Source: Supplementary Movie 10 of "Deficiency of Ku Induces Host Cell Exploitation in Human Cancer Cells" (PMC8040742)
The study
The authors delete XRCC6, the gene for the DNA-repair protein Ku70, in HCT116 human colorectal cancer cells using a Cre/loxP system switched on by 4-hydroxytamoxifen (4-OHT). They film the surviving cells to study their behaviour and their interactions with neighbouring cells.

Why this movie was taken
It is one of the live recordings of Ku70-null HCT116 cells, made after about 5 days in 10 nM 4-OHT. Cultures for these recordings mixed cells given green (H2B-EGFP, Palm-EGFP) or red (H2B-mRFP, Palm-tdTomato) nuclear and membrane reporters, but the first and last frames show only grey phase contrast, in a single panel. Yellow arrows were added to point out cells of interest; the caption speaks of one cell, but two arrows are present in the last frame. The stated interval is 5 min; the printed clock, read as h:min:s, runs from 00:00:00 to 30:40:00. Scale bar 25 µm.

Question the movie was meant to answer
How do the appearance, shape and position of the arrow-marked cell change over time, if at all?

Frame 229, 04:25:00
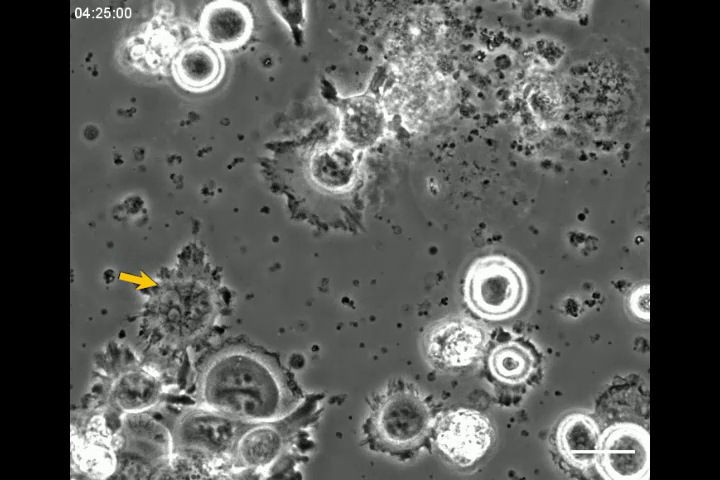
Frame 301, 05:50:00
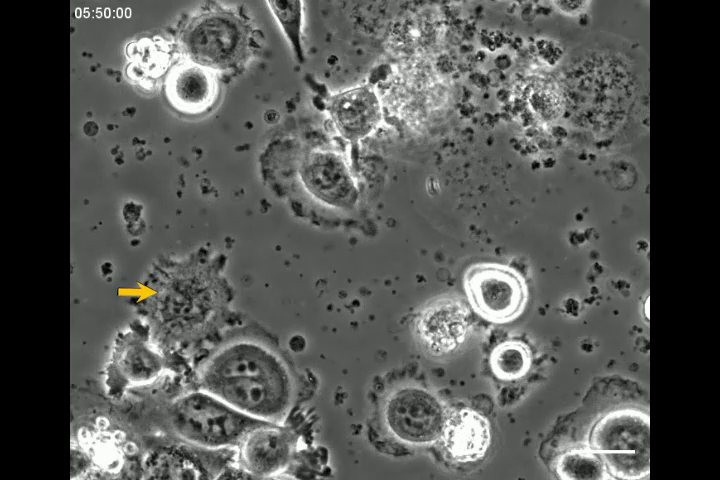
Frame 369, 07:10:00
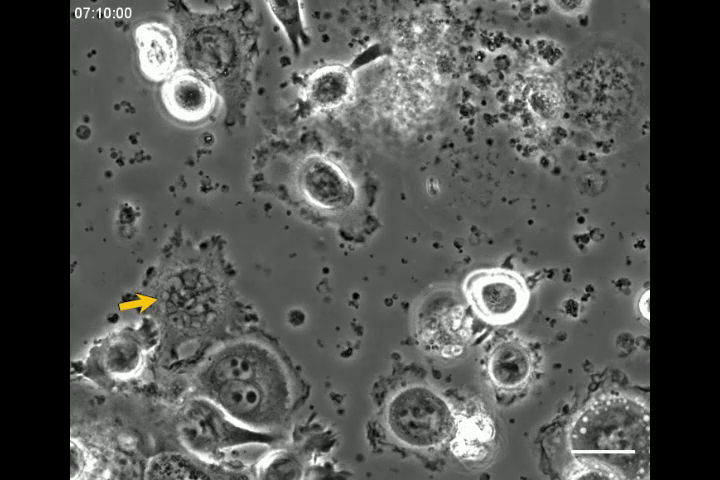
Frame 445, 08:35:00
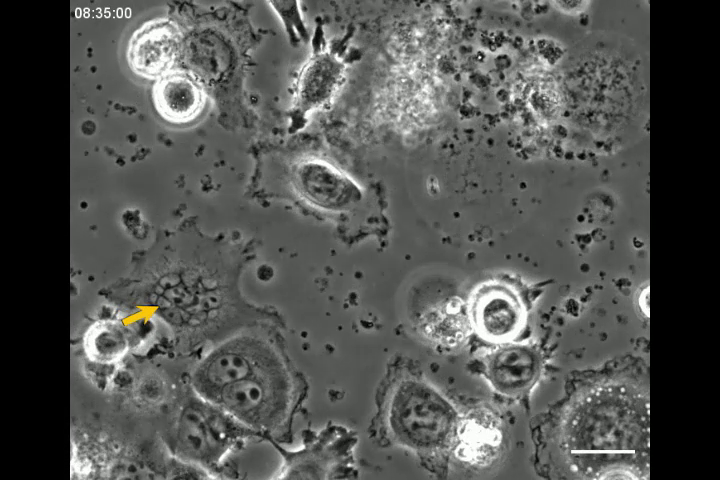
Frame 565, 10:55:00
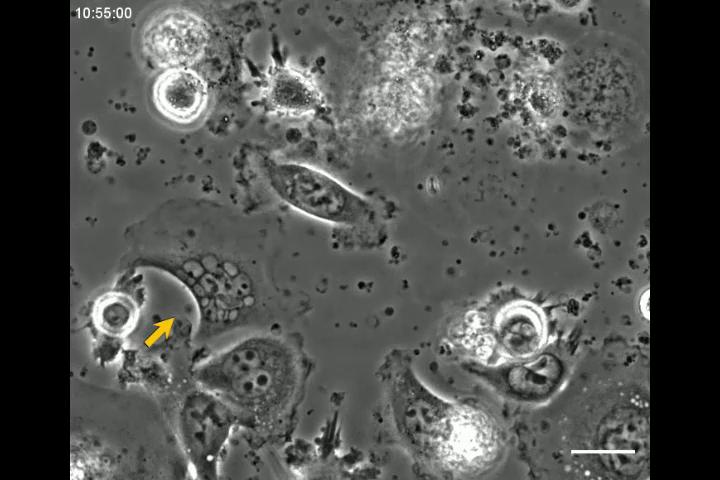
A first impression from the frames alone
One cell carries dozens of separate rounded compartments that travel singly through narrow necks and end up unequally shared between two connected territories. Seen: after a division-like episode (about 00:55-02:00), the flattening cell shows many unequal compartments instead of one nucleus. Several hold dark spots like the neighbours' nucleoli. They move as a pack and file through the neck (about 15:00-17:50). From 26:35 most gather at the far end, while the small node keeps only a few. Inference: if most are micronuclei, this is an interphase, traction-driven, unequal sharing of genetic material that needs no spindle, and a possible route to aneuploid fragments if a bridge broke. Alternative: many are vacuoles, so the sharing would have no genetic meaning. The authors' caption supports fragmented nuclei, but this movie shows no chromatin.

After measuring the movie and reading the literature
Stretching cell splits its nuclear-looking compartments very unequally
In one Ku70-deleted cancer cell, an aborted division leaves roughly 15-20 bubble-like compartments and, as the cell stretches, three or four of them end up alone at one end of a very thin bridge, but similar small bodies in sister movies mostly lack a chromatin label, so the sharing is not shown to be genetic.

The claim of genetic sharing cannot be tested in this movie, which has no chromatin channel, and the nearest test, in sister movies, came out mostly against it. What can be seen is an unequal split of compartments in one cell.

The arrow-marked round cell furrows into two lobes at about 01:05, and the lobes fuse back into one body by about 02:00. As it flattens, a pack of pale, dark-rimmed compartments appears. By hand I mark 18 at frame 541 and 20 at frame 685, not 'dozens'; the central ones may be lobes of one or a few larger bodies. Some contain dark nucleolus-like spots.

The movement is real but differs in time from the first report. At 15:00-17:50 the trailing compartments only line up behind the leading end; none is seen entering the left lobe. The split comes at about 26:35-28:30: about four queue in single file, 3-4 end up in a small node, and the rest gather in the far body. The neck between them narrows from 4.9 to about 1.2 um and shows no compartment in the sampled frames. It is unbroken at the end. None of the five other movies opened shows such a split.

What are the compartments? Movies 1 and 3 pair phase contrast with H2B. Lobes with nucleoli are strongly labelled. Of seven small bright-body measurements far enough from a lobe to resolve, six are at background and one is weakly positive; they come from two cells, one measured twice. Five more were too close to a lobe to judge. Some unlabelled bodies contain a dark dot, so a dot does not prove a nucleus. Bright bodies also travel in single file in Movie 5. In favour of chromatin, one sister cell in Fig 1C has a cluster of compartments positive for H2B and DAPI, with fainter bodies beside it. Weak labelling, clipping or compression could hide small amounts of H2B.

I favour a mixed pack of real nuclear fragments and H2B-poor bodies of unknown nature (0.65). Those reaching the node lack large nucleoli by eye, the class whose content is least certain. Traction as the cause, sorting and inheritance are inferences.

The source, the only paper I opened, reports fragmented nuclei and long protrusions for this movie, but not the split. Search results suggest that splitting of multinucleated cells without mitosis is a known kind of event. A decisive test would follow H2B, lamin and an endocytic marker in one cell through the neck.

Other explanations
(a) Nearly all compartments are true micronuclei, 0.25. For: appearance after a failed division, close packing, nucleoli, the caption, and Fig 1C, where one sister cell has a cluster of H2B- and DAPI-positive compartments with fainter bodies beside it. Against: 6 of 7 resolvable measurements of look-alikes without detectable H2B.
(b) Mostly vacuoles, 0.10. For: those look-alikes; bright bodies in single file in Movie 5. Against: nucleolus-like spots, H2B in nucleolated lobes of Movies 1 and 3.
(c) One continuous lobed nucleus, 0.10 for the node group. For: central bodies look joined. Against: no compartment visible between the two groups across about 45 um; a thin nuclear strand within the neck cannot be excluded.
(d) Apparently H2B-poor bodies carry a little chromatin hidden by weak labelling, display clipping or compression, 0.3 (overlaps a and the mixed pack). For: the one weakly positive body and the faint bodies in Fig 1C.
(e) The node is a neighbouring cell, 0.05. Against: compartments seen queuing continuously from the pack at 1369-1420.

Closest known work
Opened: only PMC8040742, the source. Same: fragmented nuclei and long protrusions in this movie. Left as new: the late separation of 3-4 compartments from the rest through a thinning neck in one cell.
Not opened, known only from search results (leads, not tests): PMC2669054, multinucleation followed by acytokinetic division of multinucleated myxofibrosarcoma cells in live video, closest in kind; PMC6702736, cytofission of cells after a regressed furrow and re-adhesion; PMC11394378, PMC8334289 and PMC4089188, amitotic or asymmetric budding from polyploid giant cancer cells; PMC7502055, PMC9968706 and PMC2851613, live fates of micronuclei in HeLa H2B-GFP. Here the bridge does not break and the bodies are unverified. Ten searches at most, openly licensed titles and abstracts, so absence from print is not established.

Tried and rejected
H2B cannot be read in the main movie (phase only). Phase brightness, calibrated on Movies 1 and 3, overlaps between H2B-positive lobes and H2B-poor bodies and was rejected as a classifier; two lobe points were misplaced (0.61 and 0.90, nucleolus or edge) and are excluded from its range. Five bodies too close to a lobe were set aside: green minus red 3, 7, 11, 15 and 25. No automatic count or individual tracking was made. First crops of Movies 1 and 3 were partly misplaced and redone. Movies 6-9 not opened (limit of five; Movies 6-9 show DAOY cells).

